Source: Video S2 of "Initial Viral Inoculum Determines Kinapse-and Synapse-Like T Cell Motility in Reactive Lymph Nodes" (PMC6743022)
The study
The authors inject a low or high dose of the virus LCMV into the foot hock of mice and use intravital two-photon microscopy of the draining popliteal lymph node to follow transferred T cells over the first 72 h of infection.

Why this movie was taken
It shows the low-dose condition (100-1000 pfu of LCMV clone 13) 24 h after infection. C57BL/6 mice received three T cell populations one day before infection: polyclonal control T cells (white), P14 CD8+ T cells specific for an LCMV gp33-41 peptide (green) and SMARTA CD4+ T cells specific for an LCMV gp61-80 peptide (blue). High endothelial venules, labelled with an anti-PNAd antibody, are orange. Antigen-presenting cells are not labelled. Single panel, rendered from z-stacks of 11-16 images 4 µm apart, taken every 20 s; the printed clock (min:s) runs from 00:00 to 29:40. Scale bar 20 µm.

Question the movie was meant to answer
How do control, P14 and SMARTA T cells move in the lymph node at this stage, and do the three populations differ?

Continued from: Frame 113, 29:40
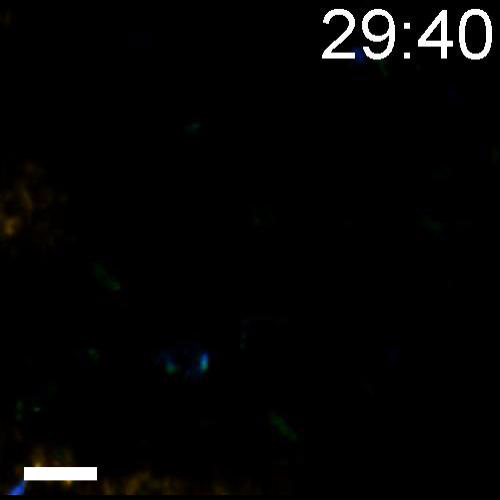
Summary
Draining-node T cells search the paracortex by stop-and-go crawling, sampling stroma and unlabelled presenting cells. From other work, T cells average over 10 µm/min there, helped in part by CCR7 ligands (PMC4865483), while antigen recognition usually slows them. Here P14, SMARTA and control cells mostly kept searching. Tracked cells gave similar median step speeds: about 10 µm/min for controls, 9 for P14 and 9.5 for SMARTA, leaving out anchored signals. Controls paused and then ran (about 23 µm/min at 05:40; a brief 28 µm/min by 12:20), a P14 cell ran near 21 µm/min by 11:20, and a SMARTA cell at 22-25 µm/min (26:40-28:20). Meetings were mostly brief: the P14-SMARTA pair at 13:40 parted within a minute. A mixed-signal body, probably resident, kept its site while cells of all three populations approached or touched it without lasting capture. One P14 cell slid along it for roughly 100 s (13:20-15:00) and left. Its early shift of several micrometres was partly tissue drift shared with its neighbour. P14-like signal near the lower venule held one site from start to end. No large LCMV-specific cluster formed.

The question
The movie answers this partly. All three populations migrate intermittently and overlap in speed and pauses; frames from 05:40-08:40, 11:20-12:20 and 26:40-28:20 show this best. The 13:40-14:40 separation and the mixed company at the body (18:20) argue against stable LCMV-specific stops. The same two-dimensional tracking gives medians near 8-12 µm/min in the uninfected movie, but only about 2-3 µm/min for the few P14 and SMARTA cells in the high-dose 24 h movie, so general arrest would have been visible. I therefore see none here, which would fit scarce presentation. Small differences remain possible: cells are few, leave the imaged depth and exchange identities; presenting cells are unlabelled; signal fades late. Quantified three-dimensional tracks from several nodes are needed.

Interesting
1. The mixed-signal body is cup-shaped around 13:00-15:00, when a passing P14 cell made it look like a closed ring, and ring-like by 17:20 and again at 26:20-28:40. It could be an autofluorescent macrophage, or a macrophage or dendritic cell that has ingested labelled debris. Stationary mixed-signal objects also occur in the uninfected movie, where the authors call a nonmotile cell a likely autofluorescent macrophage, so infection is not required. Residency is likely, identity uncertain. Test with CD11c or macrophage reporters, and mice without transferred cells.

2. Signal near the lower venule stays within a few micrometres of one site in every frame, 00:00-29:40. A small mixed-signal spot near the upper venule also stays put. Both could be resident cells; the first could instead be a P14 cell sampling for half an hour, or a niche occupied in turn. High confidence in fixed sites, low in any explanation. Test with spectral imaging, a P14-restricted genetic reporter and a dendritic-cell label.

3. One SMARTA cell, if tracked correctly, averages only about 5 µm/min from 13:40 to 23:00 (17 µm net), then crawls a further 17 µm in 80 s. Brief antigen sensing or ordinary variation could explain this; low confidence. Test with calcium or Nur77 reporters, MHC II blockade and uninfected nodes.

